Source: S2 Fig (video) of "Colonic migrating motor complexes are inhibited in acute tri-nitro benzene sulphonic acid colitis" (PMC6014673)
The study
The authors use a chemically induced (TNBS enema) model of colitis in male C57BL/6 mice and compare treated mice with healthy controls, looking at the epithelial barrier, innate immune cells and colonic motor activity. Part of the work is a protocol for two-photon imaging of immune cells in the colon of living mice.

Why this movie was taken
It is the healthy, untreated control of a pair; the other video shows a TNBS-treated mouse. The mouse is anaesthetised, with atropine to reduce gut contractions, and the colon is exposed on a stage under a 20x objective. Two dyes were injected intravenously: 150 kDa FITC-dextran, which labels the inside of blood vessels (expected green), and an anti-CD11b antibody on Alexa Fluor 594, which labels innate immune cells (expected red). Single panel. The methods give one image every 500 ms for 3 min; this file has 151 frames and no printed clock, so its exact timing is unsure. Scale bar 20 µm. In the analysis, cells stationary for more than 30 s were counted as adherent.

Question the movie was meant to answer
In the blood vessels of a healthy colon, are CD11b+ cells visible, and do they move or stay in place?

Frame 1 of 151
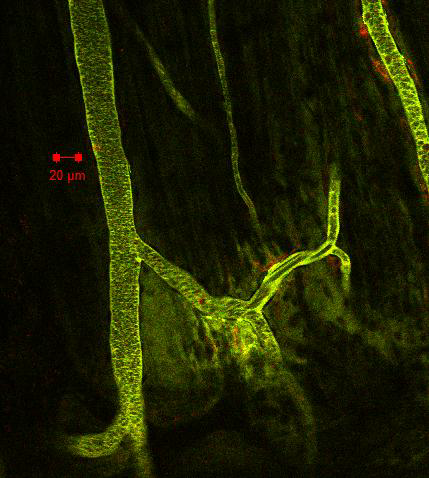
The microvessels of a healthy colon wall carry blood past resident tissue, and the experiment asks whether CD11b+ innate cells pass through them or stop. The 150 kDa FITC-dextran is large enough to stay mostly in plasma, so it outlines the lumen, while unlabelled red cells exclude it. CD11b, the αM chain of the integrin Mac-1, is carried by neutrophils, monocytes and many macrophages. In other vascular beds, inflamed endothelium displays selectins and ICAM-1 that make such cells roll and then arrest, mainly in venules; resting endothelium holds few.

Here the vessels are well filled with plasma, from a trunk nearly 30 µm wide to a capillary of about 5 µm, and sharply bounded. Fine dark streaks in the lumens are probably red cells, smeared by scanning as they flow. Below the small fork, a plasma line separates two dark lanes, as when two laminar streams merge, which suggests a venule draining toward the trunk.

CD11b signal is sparse: a cell-sized spot sits in the connecting branch and little else lies within lumens. Elongated patches beside the vessels could be perivascular macrophages, though antibody access there is uncertain and autofluorescence is possible. One frame cannot show whether any cell is adherent.

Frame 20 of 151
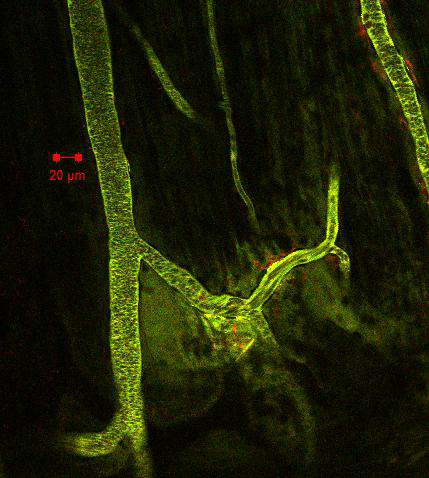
One CD11b+ cell holds its place in the connecting branch while blood and a second CD11b+ cell move past. The first excludes plasma dextran and stays within about 1 µm of the same point, measured against nearby vessel landmarks, so it is probably held to the endothelium by integrins such as Mac-1 or LFA-1 binding ICAM-1. Its 19 frame intervals span about 10 s at the stated rate, or 23 s if the file spans 3 min, short of the 30 s criterion.

The second lies in the vessel upstream of the fork at frame 18, reaches the fork at 19, about 28 µm on, and is gone at 20. That is about 56 or 24 µm/s, which fits rolling or wall-side transit, without arrest.

Plasma fills the upstream capillary at frame 2 and the connecting branch beyond the junction at 3, which supports drainage toward the trunk.

The CD11b patches outside the vessels keep their places, which fits resident macrophages but does not exclude autofluorescence. The gut wall shifted around frames 9 to 12 and recovered, probably from breathing or residual contraction. Dextran shows no clear new leakage.

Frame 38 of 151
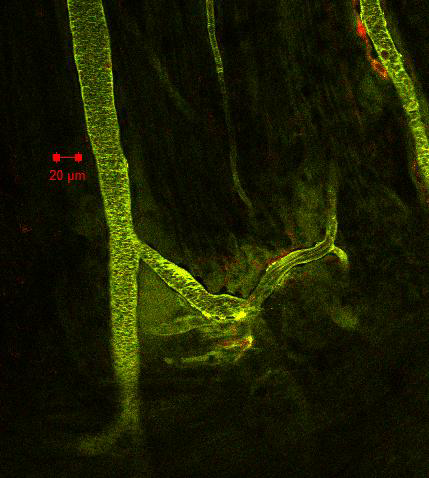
Blood and leukocytes keep moving while the held CD11b+ cell is lost from view. That cell stays in the connecting branch through frame 36 as the red-cell pattern around it changes, so its attachment outlasts the flow acting on it. Its 35 frame intervals make 17.5 s at the stated rate, or about 42 s if the file spans 3 min, so the adhesion criterion may or may not be met. Its absence at 38 does not show detachment, because the plane has shifted.

At frame 22 plasma without visible red cells fills the upstream capillary and the vessel down to the junction, and by 23 red-cell lanes are back, so red-cell delivery is uneven. CD11b spots appear for one frame each in the trunk at 27 and at the branch mouth at 28, probably passing leukocytes. In the far vessel a dextran-excluding cell advances about 17 to 28 µm per frame from 34 to 37, a pace that fits rolling.

Between frames 35 and 38 the deeper tissue and lower trunk fade while the vessels barely move sideways, suggesting axial motion, probably residual contraction or breathing. The shift sharpens elongated CD11b+ cells outside the far vessel, strengthening the perivascular macrophage reading; their brightening is probably focus, not activation.

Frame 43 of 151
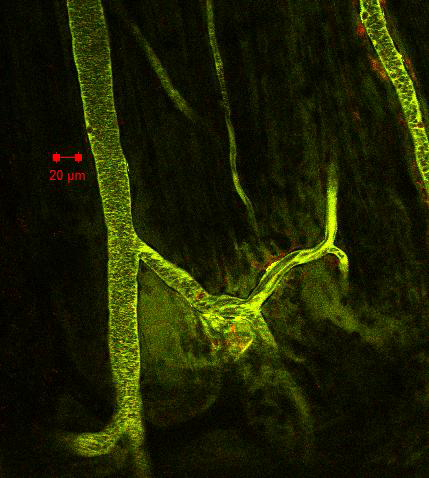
The CD11b+ cell in the connecting branch probably never let go. The wall swings back between frames 40 and 41, restoring the deep fork and lower trunk, and a cell reappears near the junction and stays put through frame 43. A different cell arresting at that same site is less likely. Its presence now spans 42 frame intervals, 21 s at the stated rate or about 50 s over 3 min, with a gap in view, so the 30 s criterion remains undecided.

Blood streams past it: the upstream capillary alternates between plasma-bright and darker with red-cell lanes in frames 41 to 43, showing uneven red-cell delivery. In the trunk, round dextran-excluding cells, a few with faint CD11b signal, appear at a new place in each frame, so they are probably leukocytes passing or rolling. One in the far vessel held still through frames 38 to 40, then was lost as the plane moved.

The perivascular CD11b+ cells there dim with the return, confirming a focus effect.

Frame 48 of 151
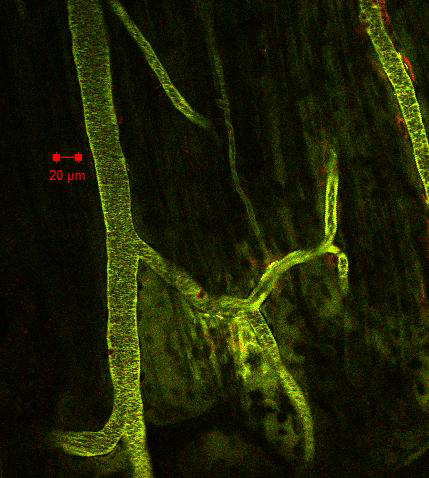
The arrested CD11b+ cell keeps its hold in the connecting branch while blood passes and the gut wall moves again. It stays by the junction, sometimes faint, and is clear at frame 48. A short plasma-rich stretch fills the branch at frame 44 and is gone by frame 45, so flow continues past it. Its stay now spans 47 frame intervals, 23.5 s at the stated rate or about 56 s over 3 min, still undecided against 30 s.

The wall drifts from frame 46 and shifts sharply between 47 and 48, probably from breathing or residual contraction. A branch below the junction reappears filled with dextran, supporting loss of focus rather than perfusion earlier. Dark, cell-sized gaps beside it may be cells excluding background signal; new leakage is not evident.

CD11b+ cells on the far vessel's opposite flank sharpen as the first set fades, consistent with perivascular macrophages at different depths. A CD11b-tinged cell at the trunk wall appears only at frame 48, so its adhesion cannot be judged.

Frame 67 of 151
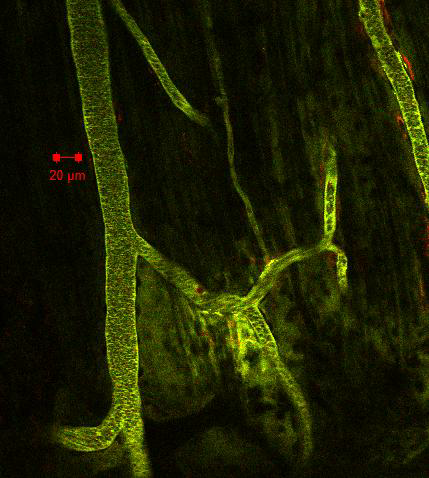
The CD11b+ cell in the connecting branch stays attached but appears to crawl slowly, and its stay now probably meets the adhesion criterion. Measured against the fork, branch mouth and lower wall, it lies about 5 µm from its starting point, shifted toward the trunk and the branch's outer side. It dims to a trace when the wall shifts at frames 64 and 65 and is clear again by 66. If it is the same cell, its 66 frame intervals make 33 s at the stated rate, or about 79 s over 3 min. Healthy colon endothelium can therefore probably hold an occasional leukocyte.

Blood keeps flowing: at frame 56 plasma without visible red cells fills the upstream capillary and the vessel into the junction, then red cells return by 57. The wall shift sharpens the lower branch, where separate dark cells packed in plasma suggest slower flow than in the streaked trunk.

CD11b-tinged cells along the trunk wall occupy new positions at frames 50 to 54, and the one seen at 48 does not persist, so these probably pass or stop only briefly. CD11b+ patches beside the capillary forks return to the same places, fitting resident cells.

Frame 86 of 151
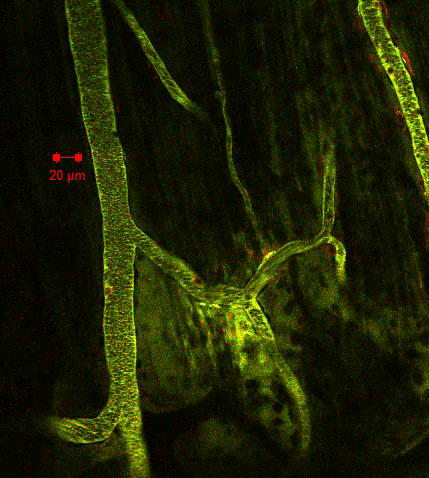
The CD11b+ cell in the connecting branch stays attached while plasma and red cells sweep past it. It remains beside the junction from frame 67 to 86, dimming to a trace only at 82, and now lies about 6 µm from its starting point, which continues the slow crawl. Its stay is about 42 s at the stated rate or 102 s over 3 min, so it probably counts as adherent.

Two dextran-excluding cells, probably different ones, arrive at the fork. The first lies just upstream at frame 70, reaches the fork at 71 and 72 and is gone by 73. The second, with faint CD11b signal, appears just upstream at 76, reaches the fork's tip at 77 and then barely moves through 86. It is probably held weakly or slowed where the streams meet, but the pause is too short to call adhesion.

The upstream capillary loses its visible red cells at frame 73 and mostly again at 80 to 82, when one dark cell travels in the plasma. At 73 the plasma keeps to one side of the junction, supporting laminar merging into a venule. Uneven red-cell entry or a brief leukocyte plug upstream could produce these gaps. The CD11b+ spot in the trunk at 86 is new.

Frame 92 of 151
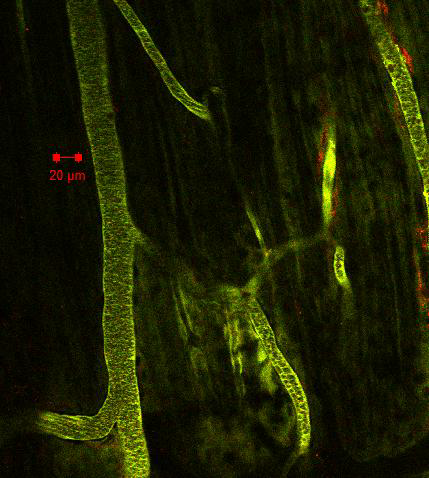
A second leukocyte is now holding at the fork, while the first stays attached in the connecting branch until the gut wall moves it almost out of focus. The fork cell, excluding dextran and carrying faint CD11b signal, stays within about 2 µm from frame 86 to 92 as the plasma and red-cell pattern around it changes. This makes simple passage unlikely and favours attachment or lodging at the branch point. Since about frame 77 its stay is only 7.5 s at the stated rate, or 18 s over 3 min, so it does not yet count as adherent. The first cell is clear through frame 90, about 44.5 s or 107 s from the start; a faint CD11b trace remains in its place at 91 and 92, which argues against release.

The trunk cell seen at 86 is gone at 87, so it was probably carried off. At 92 plasma without visible red cells fills the upstream capillary, another gap in red-cell delivery. The wall shift from 90 to 92 also sharpens CD11b+ cells along that capillary's outside, fitting perivascular macrophages.

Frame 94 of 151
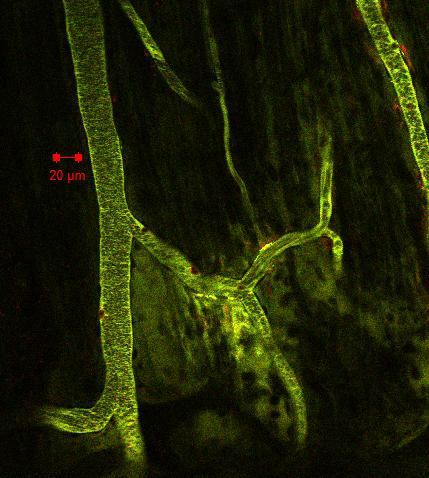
Both held leukocytes remain attached while flow in the upstream capillary changes. The gut wall swings back by frame 94 and the CD11b+ cell in the connecting branch brightens where its trace had stayed, so its fading at 92 was probably defocus. It is now about 6 µm from its starting point. Its stay is about 46.5 s at the stated rate, or 112 s over 3 min. The fork cell is still at the branch tip, about 8.5 s or 20 s since frame 77, still too short to call adherent.

The plasma gap is brief: at frame 93 dark cell outlines re-enter the capillary, and by 94 parallel plasma lines separate red-cell lanes in the vessel it feeds, as in streamlined flow.

A CD11b+ cell lies at the trunk wall at 93, and one lies about 17 µm further along the same wall at 94, more than the tissue moved. If it is one cell, that step fits rolling, but two sightings cannot exclude separate cells. The macrophage-like cells beside the capillary fade with the returning plane.

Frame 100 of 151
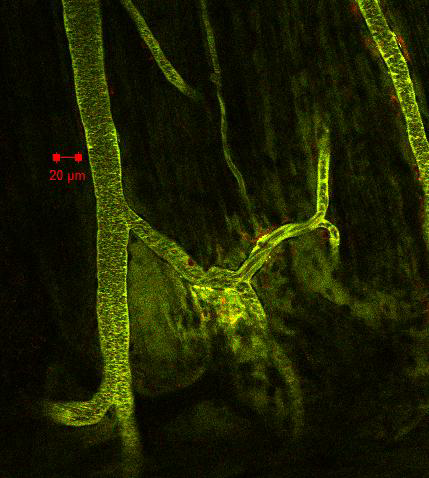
The cell paused at the fork has let go and moved downstream, while the first CD11b+ cell stays attached. The fork cell, still excluding dextran, creeps about 3 to 5 µm between frames 94 and 97, then covers about 20 µm by frame 99. That is roughly 20 µm/s at the stated rate, or 9 µm/s over 3 min, slow enough to fit rolling; it probably broke weak bonds or came free of the branch point. Its pause of about 10 or 24 s was not adhesion by the 30 s criterion. It heads toward the trunk, which supports venular drainage; at frame 100 I cannot place it confidently. By then another dextran-excluding cell lies in the vessel upstream of the fork.

The attached cell remains in view throughout, about 6 µm from its start, now about 50 or 119 s into its stay. Its clearer round outline, with the lower branch fading, reflects a plane shift.

The trunk-wall CD11b+ cell seems to lie about 30 µm nearer the branch mouth at frame 95, its steps growing, then is not found there again. This fits rolling without proving it.

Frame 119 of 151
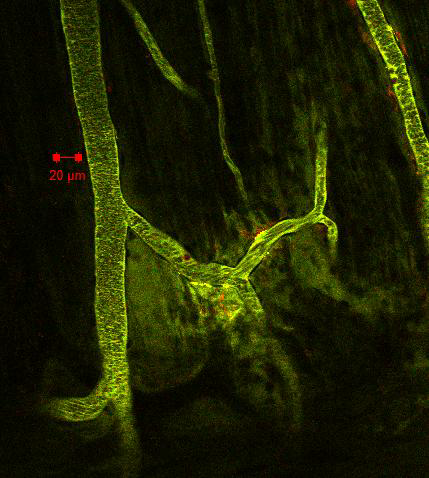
The CD11b+ cell in the connecting branch stays attached and keeps crawling slowly as other leukocytes pass. By frame 119 it lies about 8 µm from its starting point against vessel landmarks, while CD11b patches outside the vessels have not shifted. Its stay reaches 59 s at the stated rate, or about 142 s over 3 min. Nothing shows it flattening or crossing the wall.

A CD11b+ cell reaches the fork at frame 101, and one lies in the outer branch at 103. If they are one cell, it covers about 35 µm per frame, 70 or 29 µm/s. Another dextran-excluding cell is in the junction at 113, beside the attached cell at 114, just downstream at 115 and further on at 116, about 50 µm in all, or 34 or 14 µm/s. It is slowest beside the attached cell, then moves on, which fits rolling. Cells along the trunk do not persist from frame to frame either, so arrest remains the exception.

Plasma without visible red cells fills the capillary and junction as far as the attached cell at 104, and the capillary again at 115, with one dark cell riding in it. Red-cell lanes soon return. Dextran signal beneath the fork changes with focus, giving no clear sign of new leakage.

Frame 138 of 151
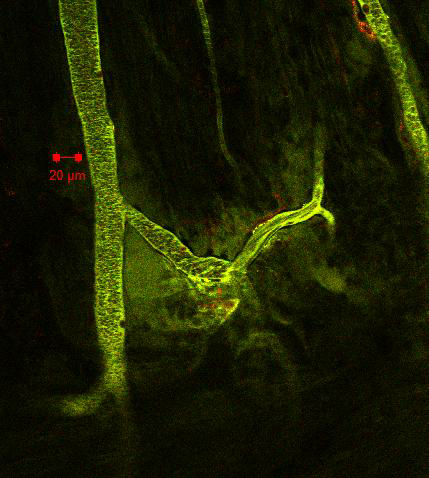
The CD11b+ cell in the connecting branch stays attached near the end of the recording, while the blood around it keeps changing. It creeps about 2 µm further toward the trunk and the branch's outer side, now about 10 µm from its starting point. It is clear through frame 137, 68 s at the stated rate or about 162 s over 3 min. At 138 it fades, but so do the lower branch and lower trunk, so the shifted plane explains this better than release.

Other cells do not stay. A dextran-excluding cell is in the vessel upstream of the fork at 124 only, and a CD11b+ cell is at the fork at 131 only. Another is probably beside the attached cell at 134 and about 14 µm downstream at 135. Others appear briefly along the trunk wall, including near the branch mouth at 129. These are probably passing or rolling leukocytes.

The upstream capillary carries separate cells in plasma at 122 to 125, then darkens at 129, probably as densely packed red cells arrive, before plasma lanes return. CD11b+ cells lining the outside of the far vessel sharpen at 138, again a focus change in probable macrophages.

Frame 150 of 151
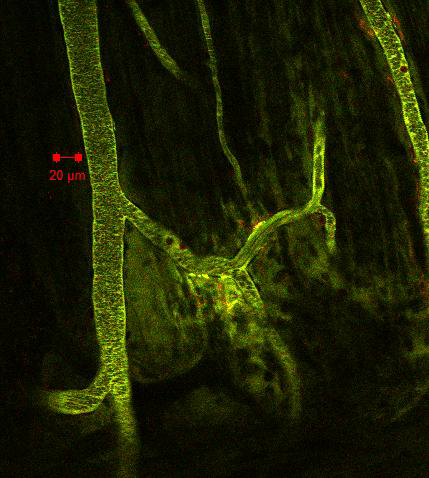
The CD11b+ cell in the connecting branch is still attached as the recording ends. It is lost from view while the wall stays displaced at frames 139 to 142. From 143 to 150 a cell with CD11b signal sits where the earlier track left off, about 10 µm from the original site, so the loss was probably defocus. Its stay is now 74.5 s at the stated rate or about 178 s over 3 min.

A second dextran-excluding cell passes it: in the junction at 147, upstream at 148, beside it at 149 and just downstream at 150. It advances about 12 to 18 µm per frame, averaging 29 or 12 µm/s, which fits rolling. In the far vessel a CD11b-tinged cell advances about 20 to 25 µm per frame from 147 to 150, with a second one behind it at 149. Cells in the trunk at 142 do not persist.

This healthy colon therefore shows mostly transient leukocytes and one probable adherent cell, without visible crossing or clear new dextran leakage. Surgical exposure itself induces P-selectin-dependent rolling in mouse cremaster venules (PMC2217554) and may contribute here.

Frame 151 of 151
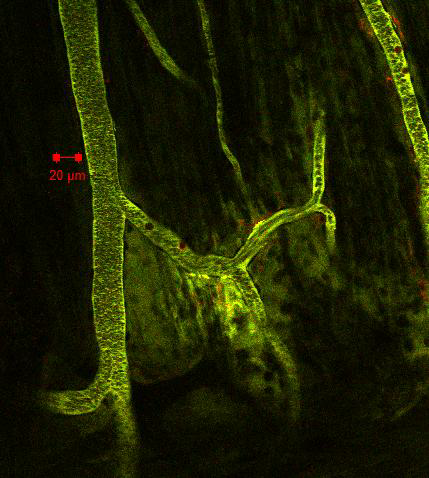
The CD11b+ cell keeps its hold to the last frame while another leukocyte rolls away from it toward the trunk. Its stay, counted from frame 1 and allowing for the gaps, ends at 75 s at the stated rate or about 179 s over 3 min, and its slow crawl has carried it about 10 µm. The dextran-excluding cell just downstream at frame 150 is probably the one now about 21 µm closer to the branch mouth. That step equals roughly 43 or 18 µm/s, faster than its steps beside the attached cell, so it may have slowed there or simply rolled unevenly. Its direction again supports venular drainage.

In the far vessel the leading CD11b-tinged cell has probably moved on by about 19 µm, and the cell behind it now lies close to where the leader was at 150. Two cells following each other at a rolling pace explain this better than one cell staying put.

Small dark cells line up singly in the upstream capillary, probably red cells in single file. The brighter dextran signal beneath the fork fits a focus change better than new leakage.

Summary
Plasma and red cells stream through healthy colon venules while leukocytes touch the wall, and most move on. Plasma stretches and cells pass from the upstream capillary into the connecting branch and on toward the trunk, so that branch drains as a venule. One CD11b+ cell stays attached near the junction from frame 1 to 151, 75 s at the stated rate or about 179 s over 3 min. It is not quite still: it creeps steadily by about 10 µm toward the trunk and the branch's outer side, while CD11b patches outside the vessels keep their places within 2 µm. Integrins binding endothelial ICAM-1 probably hold it, as in other venules.

Other cells stay briefly. One pauses at the fork from about frame 77 to 97 (10 or 24 s), then moves away. Others pass at frames 18–19, 101–103, 113–116 and 147–151, at steps that fit rolling; two follow each other along the far vessel at 147–151. Plasma without visible red cells repeatedly fills the upstream capillary (frames 22, 56, 73, 80–82, 104, 115). CD11b+ cells outside the vessels, probably perivascular macrophages, brighten and fade with focus. No crossing of the wall or clear new dextran leakage is visible.

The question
CD11b+ cells are visible in healthy colon vessels, but few: most move on and one stays attached. The attached cell is truly lost from view only at frames 38–40 and 139–142. Between 41 and 138 it is present or leaves a trace, even at 64, 82 and 91–93, so one continuous stretch lasts about 48 s at the stated rate or 116 s over 3 min. It therefore passes the 30 s criterion on either time scale, if a crawl of about 2 to 4 µm in 30 s, less than its own width, counts as stationary. Movement is shown by the CD11b+ cell at 18–19, the fork cell's departure (94–99) and the cells passing at 113–116 and 147–151, though some carry little CD11b signal. In the TNBS companion video several CD11b+ cells keep their places on one vessel, so the contrast is probably several held cells against one. One field per condition cannot give a rate.

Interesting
1. The attached cell probably crawls inside the vessel. Its displacement is steady, agrees against landmarks on all sides and does not follow focus. The speed is about 8 µm/min at the stated rate, or 3.5 µm/min over 3 min. Patrolling monocytes move at about 9 to 17 µm/min in healthy venules, with LFA-1 as the main integrin (PMC5742122), and neutrophils also crawl before crossing (PMC3603207). Its identity is a guess. Moderate to high confidence in the movement. Ly6G and CX3CR1 labels, then LFA-1 or Mac-1 blockade, would test it.

2. Cells passing the attached cell move slowest beside it at 113–116 and 147–151, and some show little CD11b signal. They could be lymphocytes or weakly labelled myeloid cells; slowing could come from contact or from the narrowed stream. Fairly sure they are leukocytes, unsure which. Ly6G, CD3 and B220 labels would identify them; P-selectin blockade would test rolling, which surgical exposure alone can induce (PMC2217554).

3. The upstream capillary alternates between plasma and red cells. Unequal red-cell partitioning at bifurcations is a main source of such unevenness in brain networks (PMC6750893); leukocyte plugs could add to it, and single dark cells do ride in the plasma at 81–82 and 115. The alternation is certain, its cause is not. Labelled red cells, line scans and neutrophil depletion would separate these causes.

